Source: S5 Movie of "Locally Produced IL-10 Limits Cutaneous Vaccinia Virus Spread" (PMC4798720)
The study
The authors infect mouse ear skin with recombinant vaccinia virus by pricking with a bifurcated needle, and use multiphoton imaging in living, anaesthetised mice to study cells that make the cytokine IL-10.

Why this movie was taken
It follows IL-10-producing cells and virus-specific T cells over time in the same field, 6 days after infection. The mouse is an IL-10gfp reporter (TIGER) given 1 x 10^5 dsRed+ OT-I CD8+ T cells before infection; these recognise the SIINFEKL peptide made by the virus and do not carry the GFP reporter. Green: IL-10gfp+ cells, also autofluorescent hairs, which lie within black follicles. Red: OT-I cells. Magenta (pseudocoloured BFP): virus-infected cells. Blue: dermal collagen (second harmonic signal). Single panel, maximum intensity projections of z-stacks. The frame label names the virus rVV-BFP-ub-SIINFEKL; the caption says VV-NP-S-BFP. Scale bar 100 µm. The printed clock runs from 00:00 to 1:30:00 (read as h:min:s), about 3 min per frame over 31 frames; the caption says a 2 h session.

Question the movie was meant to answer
Where are the green and red cells relative to the magenta area, and do they move, how and where?

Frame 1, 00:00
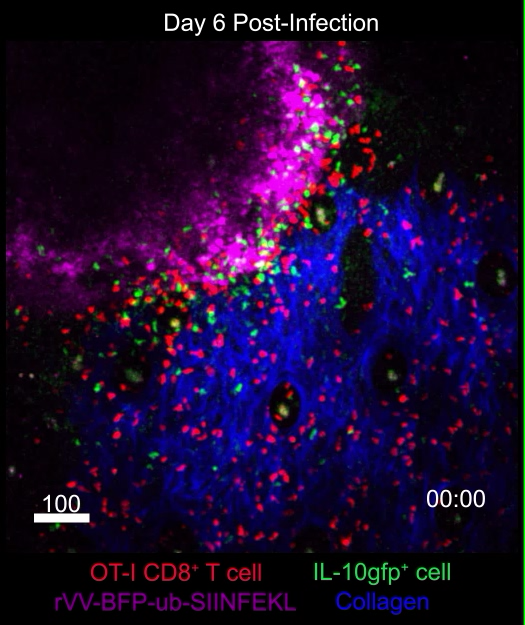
This is living ear skin six days into a vaccinia infection, when antiviral T cells have already entered the tissue. Vaccinia spreads from cell to cell, mainly through keratinocytes, and BFP marks cells expressing viral genes. OT-I CD8+ T cells recognise SIINFEKL displayed on MHC class I and can then kill or release cytokines. IL-10 generally restrains antigen presentation and inflammation, so where its producers sit suggests which encounters they could dampen. The IL-10gfp+ cells are a separate, host-derived population, since OT-I cells lack the reporter; their identity is not shown here. The movie tests whether each population patrols, arrests or enters the infected area.

Infected cells form a curved band at the lesion margin, with a dim interior that may hold dying cells, or tissue where signal is lost. IL-10gfp+ cells cluster along this margin, many overlapping infected cells, and are sparse in the collagen-rich dermis, apart from autofluorescent hairs in their follicles. OT-I cells also crowd the outer margin but are scattered widely through the dermis as well, with few in the lesion interior. IL-10 production thus appears concentrated near virus, while OT-I cells range further. Overlap in a projection cannot prove contact, and one frame cannot show movement.

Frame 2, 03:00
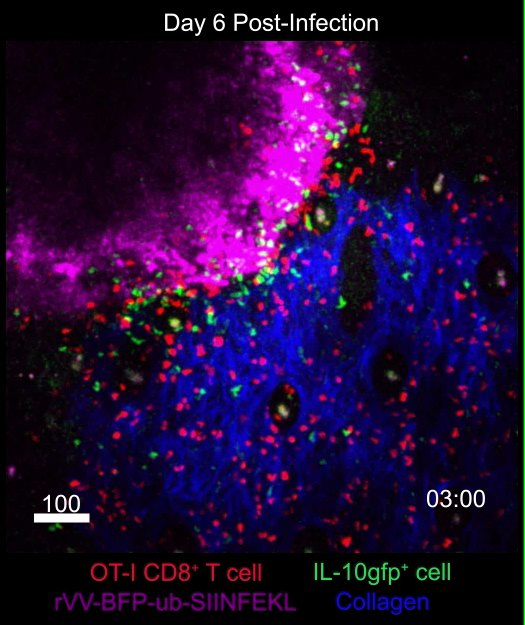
Over these three minutes both immune populations keep their overall distribution: IL-10gfp+ cells stay concentrated within and just outside the infected band, and OT-I cells stay along its outer edge and through the dermis. Within that pattern, cells rearrange locally. OT-I cells in the cluster just outside the infected band change position and shape, and an IL-10gfp+ cell beside the nearest follicle now looks elongated, which fits crawling on an actin-driven leading edge. Other cells, including several dermal OT-I cells, have hardly moved. With three minutes between frames, individual paths in the crowded margin are ambiguous, so neither net entry nor arrest can be claimed yet.

BFP rises along the whole band at once. New infection or viral gene expression would hardly do this in three minutes. Distant hairs gain BFP-channel signal in the same step while collagen stays the same, so brighter detection of BFP is more likely than viral spread or a change in imaged depth. An OT-I cell toward the lesion interior is clearer, close to fainter signal seen before; it may have moved slightly or come into the imaged depth.

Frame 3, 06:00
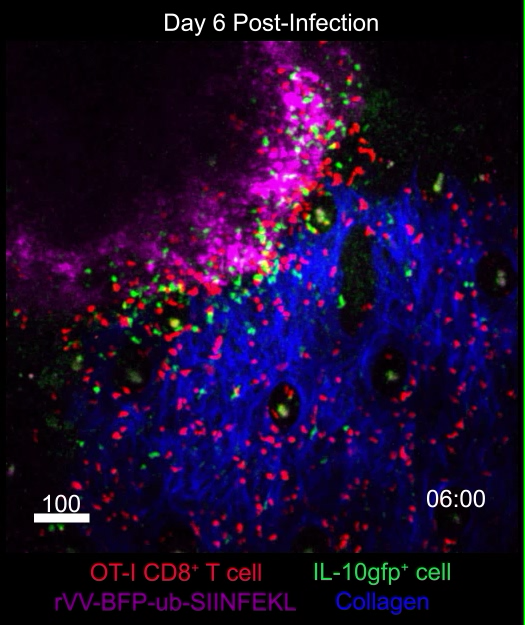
OT-I cells are now seen throughout the outer part of the infected band, intermingled with IL-10gfp+ cells, so antiviral T cells do reach the tissue where virus is being expressed. They probably did not arrive in these three minutes. BFP fell along the whole band at once, reversing the earlier rise, and strong BFP in the overlay hides OT-I cells far more than IL-10gfp+ cells. Distant hairs lose BFP-channel signal too, while collagen does not change, which supports reduced detection rather than killing of infected cells. My earlier picture of OT-I cells mainly outside the band therefore underestimated their presence within it.

Movement remains local. The elongated IL-10gfp+ cell beside the nearest follicle still hugs its edge, and OT-I cells in the cluster outside the band shift only slightly. OT-I and IL-10gfp+ signals overlap at several places along the margin, close enough for IL-10 to act if it is secreted there, but a projection cannot establish contact.

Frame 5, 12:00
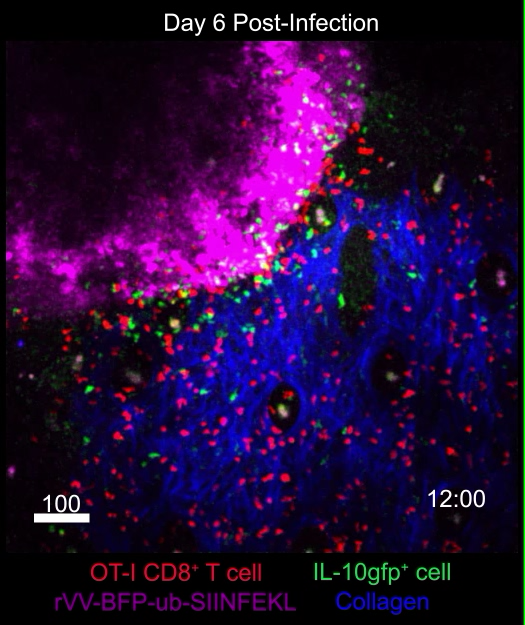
The infected band probably has not expanded, and both immune populations keep their positions around it. BFP changes little until 09:00, then surges along the whole band by 12:00. The autofluorescent hairs, even in follicles far from the lesion, gain BFP-channel signal at the same time while collagen stays similar, so brighter BFP-channel detection again explains the change. Viral spread would not light up distant hairs.

IL-10gfp+ cells remain within the band, where they still show through the strong BFP. OT-I cells seen there at 09:00 are now mostly masked, so their apparent loss is not evidence of exit or death. A few OT-I cells lie on the lesion side of the band, where one or two persist near the same spot, so some T cells do pass beyond the margin.

In the dermis, many OT-I cells are almost stationary, while some IL-10gfp+ cells change shape and shift by about a cell length. That fits slow, local probing, with no collective movement toward virus. One OT-I cell just outside the lower arm of the band has kept its place since 00:00, each time with an IL-10gfp+ cell touching or overlapping it.

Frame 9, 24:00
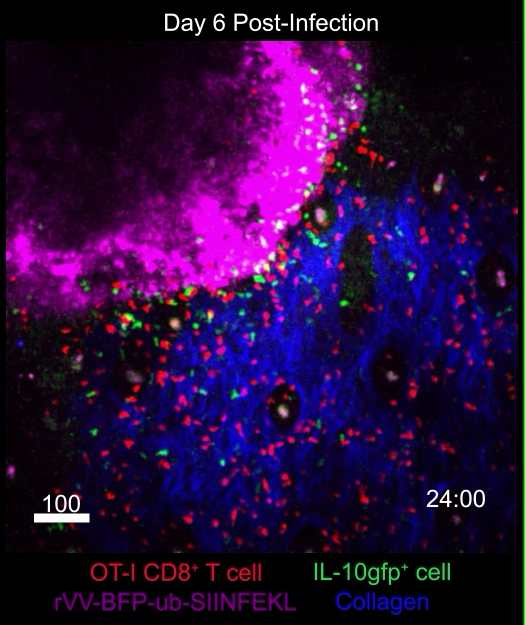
IL-10gfp+ cells are actively motile but stay within the infected zone and its border. Inside the band they rearrange between time points: several gather near the bend at 15:00, and by 24:00 fewer show there and more lie near the outer edge, though who moved where cannot be traced. At the nearest follicle, one IL-10gfp+ cell keeps to the lesion-facing inner rim through to 24:00. In the collagen just below it, a single IL-10gfp+ cell at 12:00 has become a short arc of three by 24:00; one of these may have crawled about 20 µm from the follicle edge, where a cell stood at 21:00. Another, at the edge of the larger collagen-free oval, changes shape but stays put, as if probing locally.

OT-I cells remain mostly outside the band. Those in the cluster beside its upper part become stretched or irregular while barely relocating, and dermal cells shift short distances without streaming toward virus. Antigen recognition could hold cells back, but crowding or adhesion could too.

The band's outer edge is stationary, so there is no visible spread or clearance. BFP stays strong in band and hairs, so OT-I cells within it remain undercounted.

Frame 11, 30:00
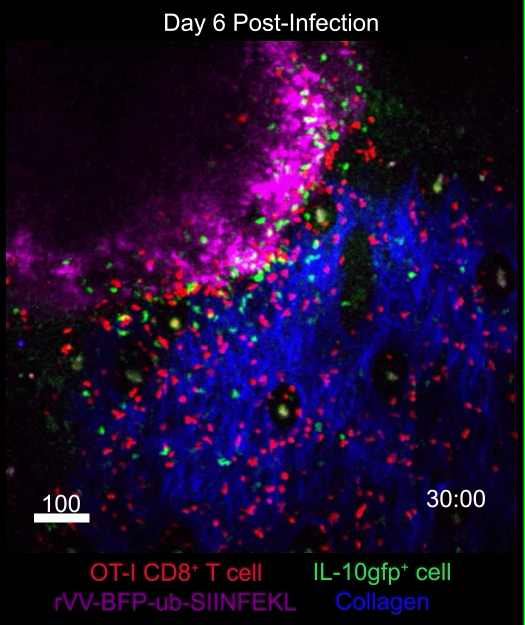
OT-I and IL-10gfp+ cells share the infected band. The BFP signal is steady until 27:00, then drops abruptly by 30:00, revealing OT-I cells throughout the band's lower arm and bend, intermingled with IL-10gfp+ cells. Distant hairs lose BFP-channel signal at the same moment, so reduced detection explains this better than killing of infected cells or sudden T-cell entry. My statement at 24:00 that OT-I cells remain mostly outside the band therefore understated how many are in it.

Both populations show mixed behaviour. An IL-10gfp+ cell in a BFP-poor gap near the bend holds its position throughout. On the lesion side, a bright OT-I cell may travel roughly 50 µm along the band's inner edge in six minutes, which would be ordinary T-cell crawling speed. However, a fainter OT-I cell stood about 10 µm from its end point at 24:00, so two different cells could explain the change; whether infected tissue arrests OT-I cells stays open. Dermal OT-I cells still shift locally, without streaming toward virus.

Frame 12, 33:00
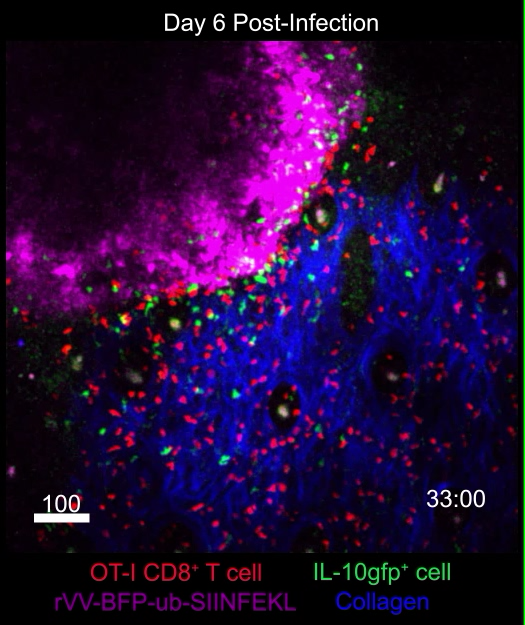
Both immune populations hold their places around the infected tissue while individual cells keep probing. BFP rebounds along the whole band and in distant hairs together, so detection has risen again and the OT-I cells uncovered at 30:00 are masked once more; neither viral spread nor T-cell exit is needed to explain this.

IL-10gfp+ cells show both anchoring and crawling. The cell in the BFP-poor gap near the bend stays put. At the nearest follicle, a rounded cell at the lesion-facing inner rim gives way to one stretched along that rim, probably the same cell elongating. In adjacent collagen, two IL-10gfp+ cells hold position while a stretched one disappears from its spot, having crawled away or left the imaged depth.

A stack of OT-I cells along the band's upper outer edge barely moves, compatible with retention by antigen, adhesion or crowding. On the lesion side, one bright OT-I cell is replaced by two dimmer ones within about 15 µm; movement of neighbouring cells is likelier than division, but identity is uncertain.

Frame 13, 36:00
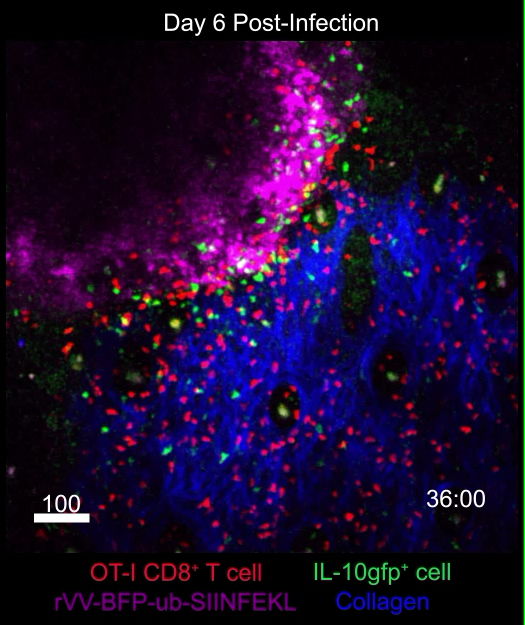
OT-I and IL-10gfp+ cells are intermingled through the upper arm of the infected band as well as its bend and lower arm, so both populations share virus-expressing tissue along most of the visible margin. They become easier to see because BFP falls along the band and in several hairs at once, which again points to reduced detection rather than clearance. Overlapping signals beside the nearest follicle suggest close neighbours, within range of locally secreted IL-10, but not proven contact.

IL-10gfp+ cells mostly reshape in place. The cell in the BFP-poor gap stays put, and the stretched one at the follicle's inner rim becomes more compact without leaving, which fits probing while anchored. In the lower band, another pair appears about 15-20 µm nearer the outer edge, if these are the same cells.

The OT-I stack on the upper outer edge persists. The two lesion-side OT-I cells remain separate, at most about 10 µm from their previous spots, so the faster crawling inferred there earlier is not sustained.

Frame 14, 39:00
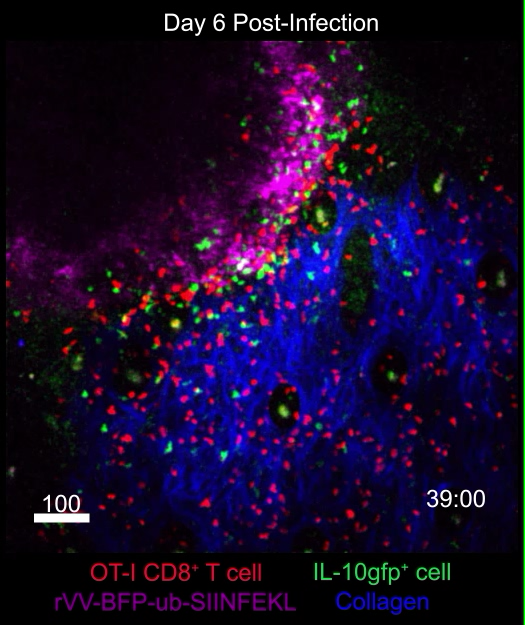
OT-I and IL-10gfp+ cells remain intermingled along the infected band, and a few of each now show clearly on its lesion side. There, a bright OT-I cell lies where none was visible at 36:00, and an IL-10gfp+ cell is brighter and about 20 µm from its nearest earlier match. BFP is sparse there, so unmasking alone does not explain the OT-I cell. The two dim OT-I cells seen nearby at 36:00 are still in place, so it did not come from either of them; it probably moved into the imaged depth or crawled about 40 µm from a third dim cell. Both cell types can therefore probably move beyond the strongest infection.

More OT-I cells also show within the bend, but BFP falls along the whole band and in hairs together, so detection again explains this better than entry or killing.

Elsewhere, cells are anchored. The IL-10gfp+ cell in the BFP-poor gap, two in collagen and the OT-I stack hold position, and an IL-10gfp+ cell beside that stack becomes irregular in place, as if probing. The compact cell at the nearest follicle's inner rim fades, having moved or left the imaged depth.

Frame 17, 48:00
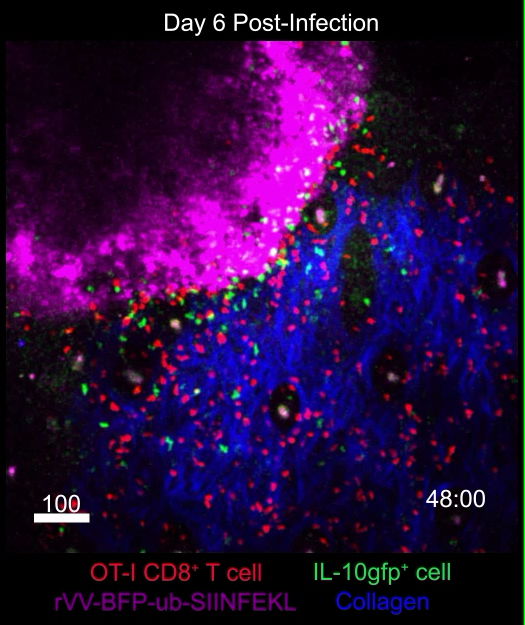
IL-10gfp+ and OT-I cells occupy the same infected tissue, and by 45:00 several IL-10gfp+ cells are grouped in the band on the lesion-facing side of the nearest follicle, with OT-I cells among them. That mixing would suit local IL-10 signalling to T cells or antigen-presenting neighbours, although signalling is not shown. BFP is at its lowest then, so much of the apparent gathering is unmasking. By 48:00 BFP surges along the whole band and in distant hairs, hiding OT-I cells again; the wider-looking band is therefore not evidence of viral spread.

The adjacent OT-I and IL-10gfp+ cells on the lesion side at 39:00 have both left their places by 42:00, where BFP is too sparse to hide them. A dim OT-I cell nearby stays put and collagen is unchanged, so a shift of the whole stack is unlikely. The two cells may have passed out of the imaged depth, or crawled: a dimmer OT-I cell about 25 µm away could be the same one. Cells on this side are thus not all arrested, but paths cannot be followed.

Outside the band, anchoring continues: the OT-I stack persists and two IL-10gfp+ cells in collagen reshape in place.

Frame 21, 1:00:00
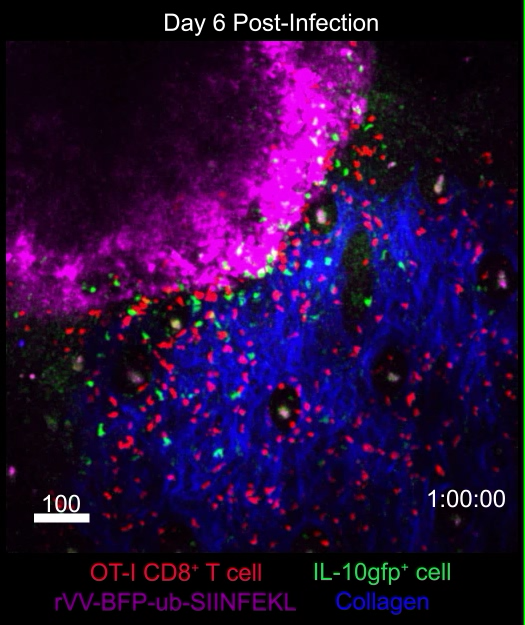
OT-I and IL-10gfp+ cells keep rearranging at the infected margin without changing sides as populations. Just outside the bend, overlapping signals at 48:00-51:00 give way by 1:00:00 to OT-I cells mostly on the collagen side and IL-10gfp+ cells mostly on the infected side, so contacts there may be brief. Just outside the lower arm the opposite holds: one OT-I cell has stayed within about 5-10 µm since 00:00, and at least one IL-10gfp+ cell has touched or overlapped it in every frame, so a fixed T cell could be exposed to a locally released cytokine for an hour. The neighbours change place around it, and projection leaves true contact unproven.

Other motility is also local. OT-I cells beside the upper band draw into a tighter clump from about 57:00, so they are retained in the area but not immobile. In collagen, one IL-10gfp+ cell stretches at 51:00-54:00 and rounds up again about 15 µm away, while its neighbour barely moves. The IL-10gfp+ cell in the BFP-poor gap still holds its position.

BFP eases back gradually, and the band's outer edge does not advance or retreat, so neither viral spread nor clearance is evident.

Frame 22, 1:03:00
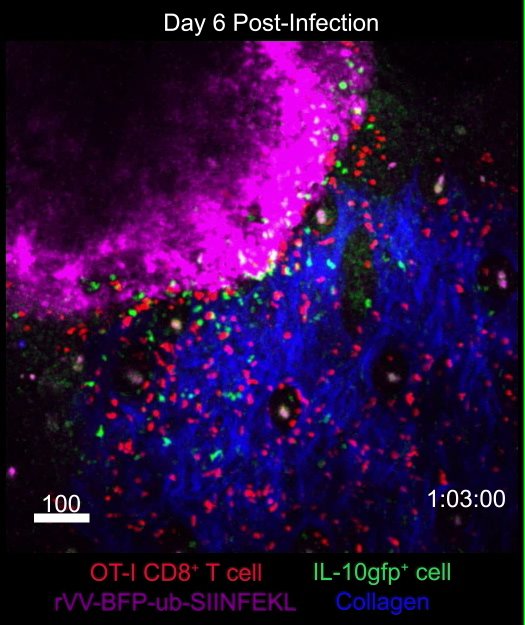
OT-I cells beside the upper band separate again within three minutes: the tight clump at 1:00:00 becomes several distinct cells in the same small area. The tightening I described from 57:00 was therefore temporary, fitting cells jostling within a neighbourhood that retains them better than stable clustering around one antigen-presenting cell.

Where BFP is weaker in the lower band, two IL-10gfp+ cells merge into one irregular outline without leaving. OT-I signal beside a neighbouring IL-10gfp+ cell enlarges and shifts about 15 µm, so T cells can probably still crawl within infected tissue alongside IL-10 producers. In collagen, an IL-10gfp+ cell stretches again in place, while the one in the BFP-poor gap stays put.

Several rounded IL-10gfp+ cells become clearer at the upper outer edge, by local movement or entry into the imaged depth. BFP strengthens along the band and in distant hairs, again suggesting detection rather than spread.

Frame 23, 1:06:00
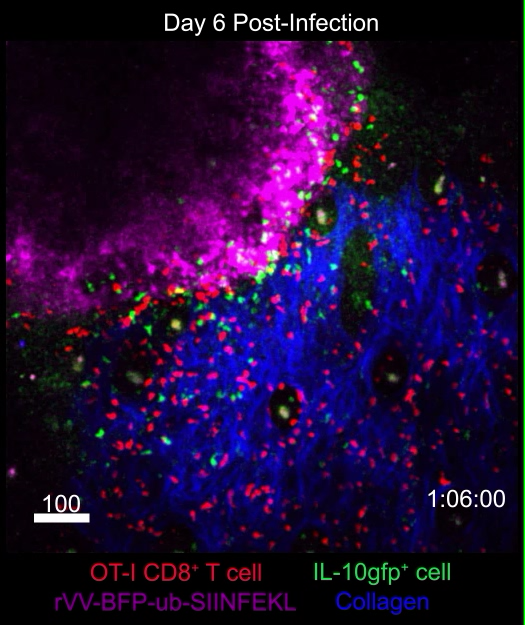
OT-I and IL-10gfp+ cells remain intermingled through the upper arm, bend and lower arm of the infected band. They emerge now because BFP falls along the whole band while distant hairs lose BFP-channel signal. The thinner-looking band is therefore not evidence that T cells cleared infected cells in three minutes.

The IL-10gfp+ cell at the edge of the BFP-poor gap still holds its place, within about 10 µm of where it has stood since at least 24:00, while a fainter neighbour in the gap seen at 1:03:00 disappears. Such long residence fits a cell anchored by adhesion or repeated stimulation, beside others that pass through. At the upper outer edge, one rounded IL-10gfp+ cell stays put while another disappears and one shows about 40 µm away, nearer the outer edge. That could be fast crawling, but identity is uncertain.

Beside the bend, one IL-10gfp+ cell in collagen becomes thinner in place, as if probing or squeezing between fibres. The OT-I stack persists, and OT-I and IL-10gfp+ signals overlap at several points along the outer edge, compatible with local IL-10 exposure without proving contact.

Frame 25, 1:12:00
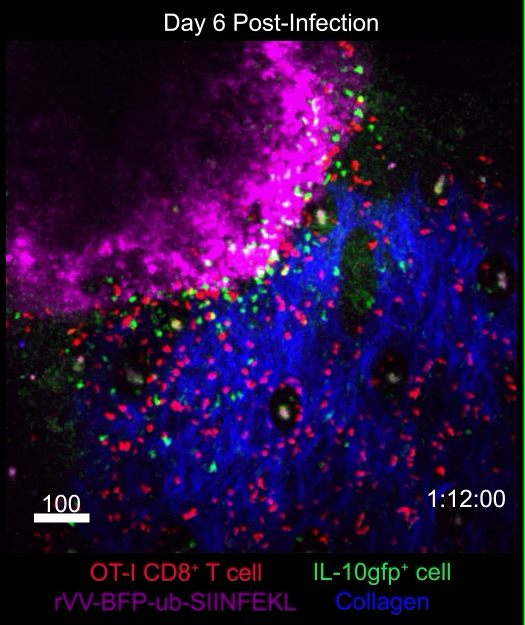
IL-10gfp+ cells change shape inside the infected tissue itself, which suggests that they can crawl among virus-expressing cells as well as along the border. In the upper arm of the band, mostly rounded cells at 1:09:00 give way by 1:12:00 to two or three stretched, curved ones that show through the BFP, although identities are uncertain. The resident IL-10gfp+ cell at the BFP-poor gap keeps its place.

Along the lower border, a dense mixed group of OT-I and IL-10gfp+ cells loosens into more separate cells, yet one association outlasts it. The OT-I cell that has kept its place just outside the band stays fixed, while what appears to be the same IL-10gfp+ neighbour moves by 1:09:00 from its band-facing flank to its side, still touching or overlapping. Contact with a changing face suggests a motile cell held near a stationary one, perhaps by a shared antigen-presenting cell. The OT-I stack beside the upper band stays elongated in place, and OT-I signal still lines the lesion-facing rim of the nearest follicle.

BFP dips at 1:09:00, then surges along the whole band and in hairs, so the apparent thickening reflects detection, not spread, and OT-I cells within it are masked again.

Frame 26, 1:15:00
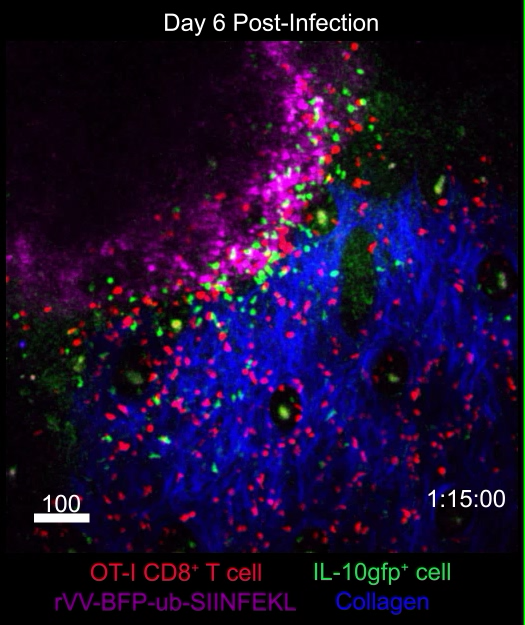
OT-I and IL-10gfp+ cells share virus-expressing tissue along the whole visible band, and OT-I cells also reach its lesion side. They reappear in the upper arm and bend as BFP collapses along the band and hairs lose their BFP-channel signal, so detection explains this better than T-cell entry or killing.

Several OT-I cells now stand out on the lesion side, where BFP was only moderate. Two of them were already faintly visible at 1:12:00 within about 15 µm, so unmasking accounts for at least part of this, and short crawls are possible for the rest. OT-I cells therefore probably occupy tissue beyond the strongest infection for some time.

In the upper arm, a stretched IL-10gfp+ cell persists with OT-I signal now visible beside it, within reach of secreted IL-10. The OT-I stack outside the upper band separates into rounder cells within the same small area, again fitting local jostling. The dermal pattern barely changes.

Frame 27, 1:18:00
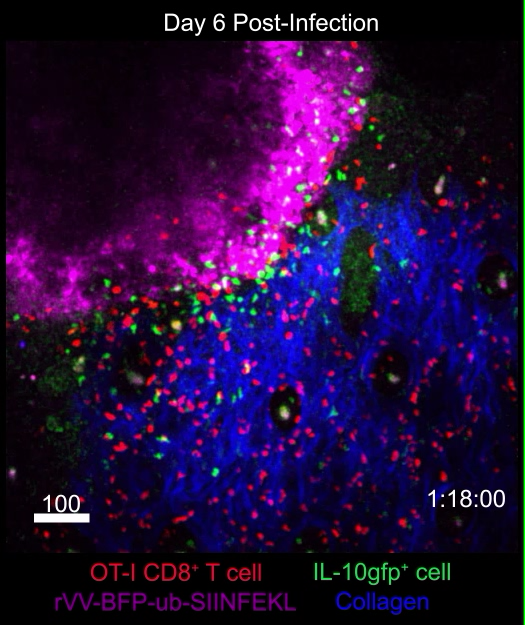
OT-I cells persist on the lesion side of the infected band, which strengthens the case made at 1:15:00 that some T cells lie beyond the strongest infection. Four or so cells there have close matches three minutes later: one holds its place but rounds up, another shifts roughly 15 µm along the margin, and others move less than about 10 µm. That fits slow, local probing, with no directed move deeper; antigen, damaged tissue or reduced motility could each explain it.

Just outside the upper band, two rounded OT-I cells give way to one stretched outline, again jostling within the same neighbourhood. Most IL-10gfp+ cells at the bend and in collagen stay put, and the large OT-I group beside them persists. The stretched IL-10gfp+ cell in the upper arm now looks like a row of spots, so it may have been several neighbours.

BFP surges along the band and in hairs together, so detection has risen and OT-I cells within the band are hidden; this does not indicate spread.

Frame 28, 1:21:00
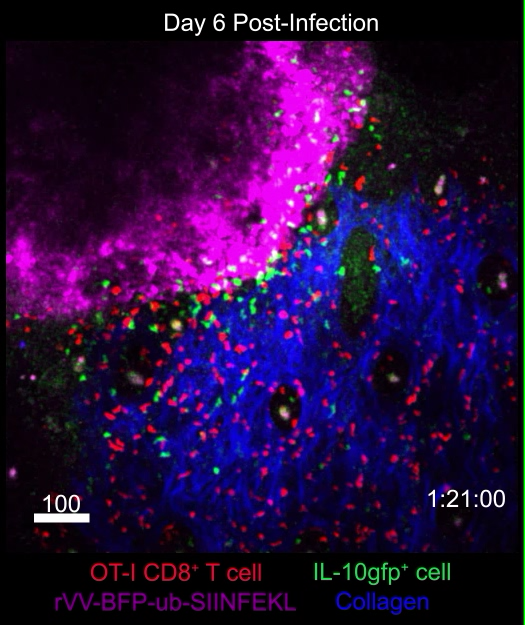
OT-I and IL-10gfp+ cells keep probing locally at the infected margin, and some close neighbours remain together for at least this interval. In the BFP-poor lower border, an OT-I cell and an IL-10gfp+ cell about 20 µm from it both hold position. Just outside the band, the long-stationary OT-I cell still has an IL-10gfp+ cell against it. Such T cells could receive IL-10 for minutes or longer, if the cytokine is secreted.

On the lesion side, three OT-I cells have plausible matches within about 5-20 µm, again slow local movement, while others are lost from view. An OT-I cell also appears deeper, having crawled there or entered the imaged depth. At the BFP-poor gap, one IL-10gfp+ cell stays on the edge while fainter neighbours vanish, so residence differs between cells.

In the dermis, the OT-I cell bordering the large oval reshapes in place. BFP rises further along the band and in hairs, so wider-looking infection and missing OT-I cells probably reflect detection and masking, not spread or exit.

